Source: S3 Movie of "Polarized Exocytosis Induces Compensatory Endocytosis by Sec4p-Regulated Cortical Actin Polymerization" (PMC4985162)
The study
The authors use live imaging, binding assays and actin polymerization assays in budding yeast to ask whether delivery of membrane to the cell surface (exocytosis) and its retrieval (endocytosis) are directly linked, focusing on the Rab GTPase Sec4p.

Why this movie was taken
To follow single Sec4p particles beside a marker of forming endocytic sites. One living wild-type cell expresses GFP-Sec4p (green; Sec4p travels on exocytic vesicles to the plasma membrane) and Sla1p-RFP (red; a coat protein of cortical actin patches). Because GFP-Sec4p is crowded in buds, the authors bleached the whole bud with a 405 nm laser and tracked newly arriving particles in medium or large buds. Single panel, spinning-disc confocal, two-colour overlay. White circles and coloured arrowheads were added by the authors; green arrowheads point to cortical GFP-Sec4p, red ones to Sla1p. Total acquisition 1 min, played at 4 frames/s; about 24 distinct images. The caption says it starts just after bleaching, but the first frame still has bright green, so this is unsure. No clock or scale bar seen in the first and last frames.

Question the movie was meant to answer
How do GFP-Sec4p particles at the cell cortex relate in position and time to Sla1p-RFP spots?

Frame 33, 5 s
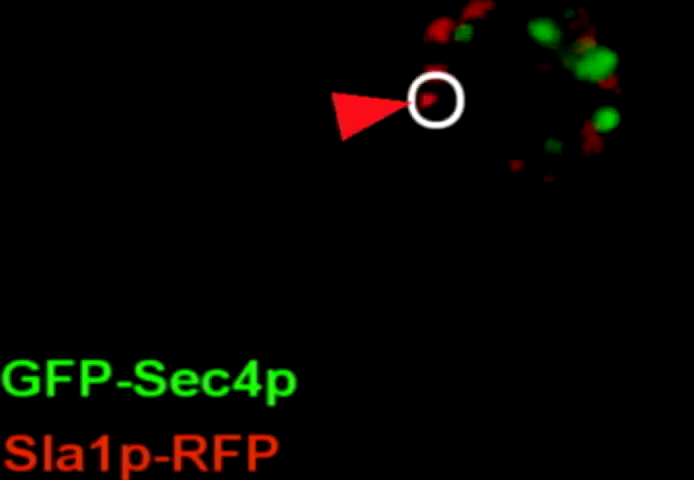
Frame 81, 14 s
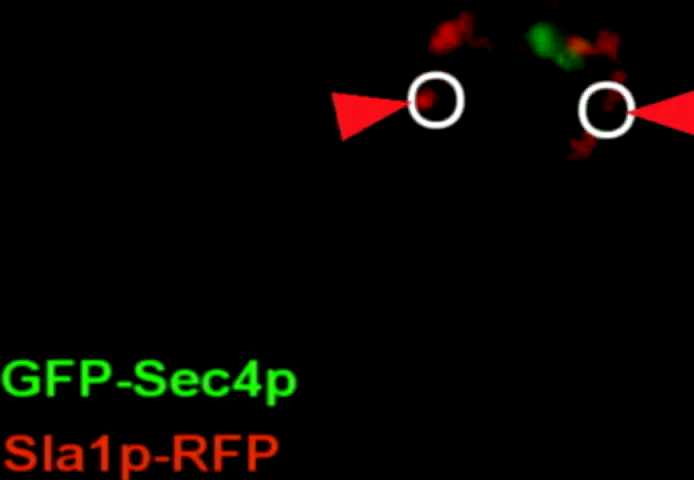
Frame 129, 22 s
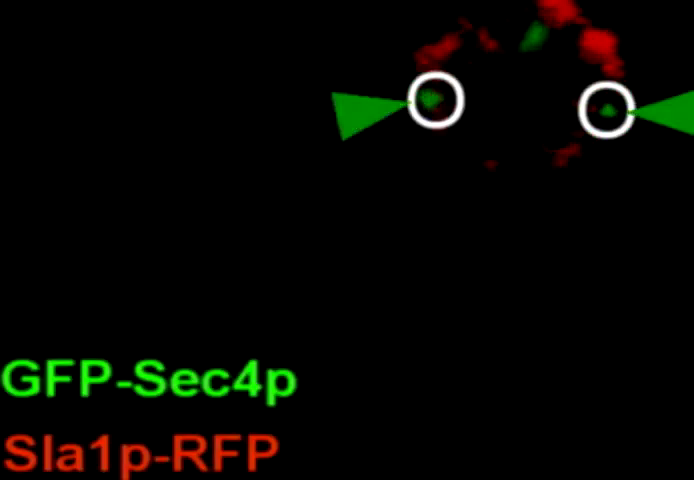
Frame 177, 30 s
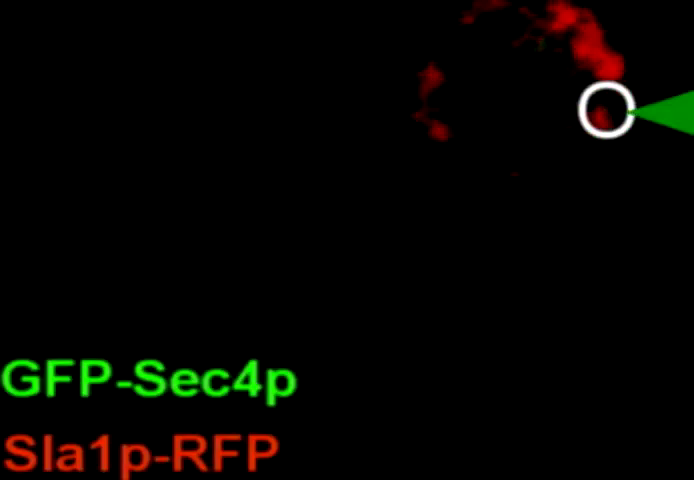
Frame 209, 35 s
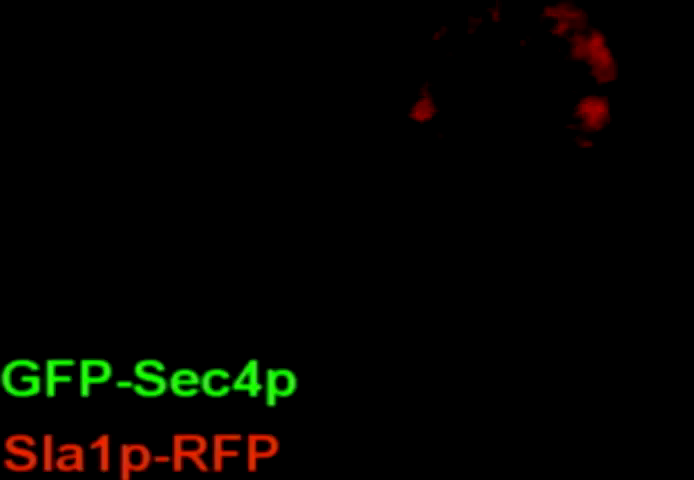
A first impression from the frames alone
Recurring order at marked endocytic sites: Sla1p first, Sec4p joins late, coat lost, Sec4p still at the cortex. Seen: the first site has Sla1p from about 5 s, overlap at 16-19 s, mainly Sec4p at 22-27 s, then no Sec4p at 30 s. The second repeats this, with its Sla1p faint at 14 s. The third has Sla1p from 35-38 s, overlap at 49-52 s and Sec4p without coat at 55-60 s. Known: Sla1p leaves around internalization, and Sec4p is expected on incoming secretory vesicles. Inference: Sec4p may be recruited to maturing endocytic sites, perhaps to promote actin assembly, and stay at the surface instead of being internalized. The authors chose these sites, sampling is nearly 3 s, and the third site has a positional jump, so chance docking is not excluded.

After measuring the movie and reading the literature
Coat first, Sec4 second: already the authors' result
At author-picked spots on one yeast bud a vesicle protein appears where an endocytic coat is already present or just brightening and outlasts it by some seconds, but only two of three spots show the whole order in one place, the order is the paper's own result, and recruitment is not tested by this movie.

First, what is missing: this movie cannot test whether endocytic sites recruit Sec4p. That needs many unselected sites, fast simultaneous colours and shuffled controls. The weak control I could run found no overall excess of Sec4p on Sla1p (0.43 against 0.34 after rotation, P 0.23).

Budding yeast bring membrane to the bud on vesicles carrying the Rab Sec4p and retrieve it at patches coated with Sla1p. The first reader saw, at three circled sites, coat first, Sec4p joining, coat lost, Sec4p remaining.

There are 24 distinct images about 2.6 s apart. The full order occurs in one place at 2 of 3 sites, and cleanly at only one. Site A has four Sla1p images, two of overlap and three of Sec4p alone. At B the only earlier coat image is faint and about 11 px away. At C the last Sec4p spot is about 18 px from the overlap and may be another particle. A scan of 230 rim positions finds the order around A and B only.

Against recruitment, 0 of 3 unmarked later Sec4p particles lie on Sla1p, and many coat losses have no visible Sec4p, though bleaching weakens that last point. In favour, Sla1p rises sharply on the image when Sec4p appears at 3 of 3 marked sites, among the largest rises on the rim. A spot entering focus with both colours would do the same.

In other movies, Las17p precedes strong Sec4p at 5 of 5 circled sites, with a clear Sec4p-only phase at 1 of 5; Abp1p follows Sec4p at 2 of 3. The exact Sla1p pair is not repeated.

The paper already reports this order, citing this movie, with kymographs of it in Fig 1A and a mean peak lag of about 8 s in Fig 1D. It also proposes the reader's mechanism in Fig 7, and a 2025 study supports the biochemistry. Fig 4 follows Sec4p without Sla1p.

What is left is small. Marked overlaps last two images where Methods ask for three or more, and here the Sla1p peak falls within one image of the Sec4p peak. These are hints from selected sites in one cell. Whether cortical Sec4p is deposited protein or a tethered vesicle is also open, since tethering lasts about 5 s. Judgement: order seen at two sites, already published, cause untested.

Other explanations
1) Independent docking on a crowded endocytic rim plus selection of examples: about 0.25 as sole cause. For: rotation P 0.23, unmarked particles 0 of 3. Against: the coincident red jump at 3 of 3 marked sites.
2) A spot carrying both colours moving into the focal plane: would explain the simultaneous jump at B and C; about 0.15; no depth data to test it.
3) Cortical Sec4p is on a tethered vesicle, not deposited protein: about 0.4, compatible with others. For: published 5 s tethering with constant Sec4. Against: about 13 s dwell at A and B.
4) Sequential exposure (1.0 s red, 61 ms green), clipping or compression: about 0.05; may shift edges by an image, not create A's order.
5) Bleed-through: 0.02.
6) Sec4p internalized with the coat: about 0.1; green outlasts red near the same place at A and B, but depth is unknown.
These overlap and need not sum to one.

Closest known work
Nearest: PMC4985162 (opened), the source, same movie, order and mechanism. Left as new: only the hint that Sla1p brightens on the same image as Sec4p arrives and the roughly 8 s Sec4p-only phase, in 3 and 2 selected sites.
PMC12081870 (opened): activated Sec4 relieves Sla1 inhibition of Las17 in vitro; supports mechanism; no live Sec4/Sla1 timing in passages read.
PMC9671497 (opened): 5 s Sec4 vesicle tethering, Sec4 lost at fusion; no Sla1 comparison in passages read.
PMC13200705 (opened): Snc2 compartments overlap Sla1 in buds, authors decline functional reading because of background; different marker.
PMC9934678 (listed, not opened): Sec4 activation redirected to endocytic vesicles; different question.

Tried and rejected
Repeated or spliced frames: 24 distinct images, not the cause. General red brightening or focus shift: red outside circles rises 329 to 395 and 259 to 287 (arbitrary units), too little to explain the jumps. Bleed-through rejected. B's green arrowhead at 30 s: no green there, only red. Residues near (623,145) are arrow edges. First version of the site test returned no output; a faster version ran. Near-static green between 153-169 and 345-361 may be compression, not resolved.

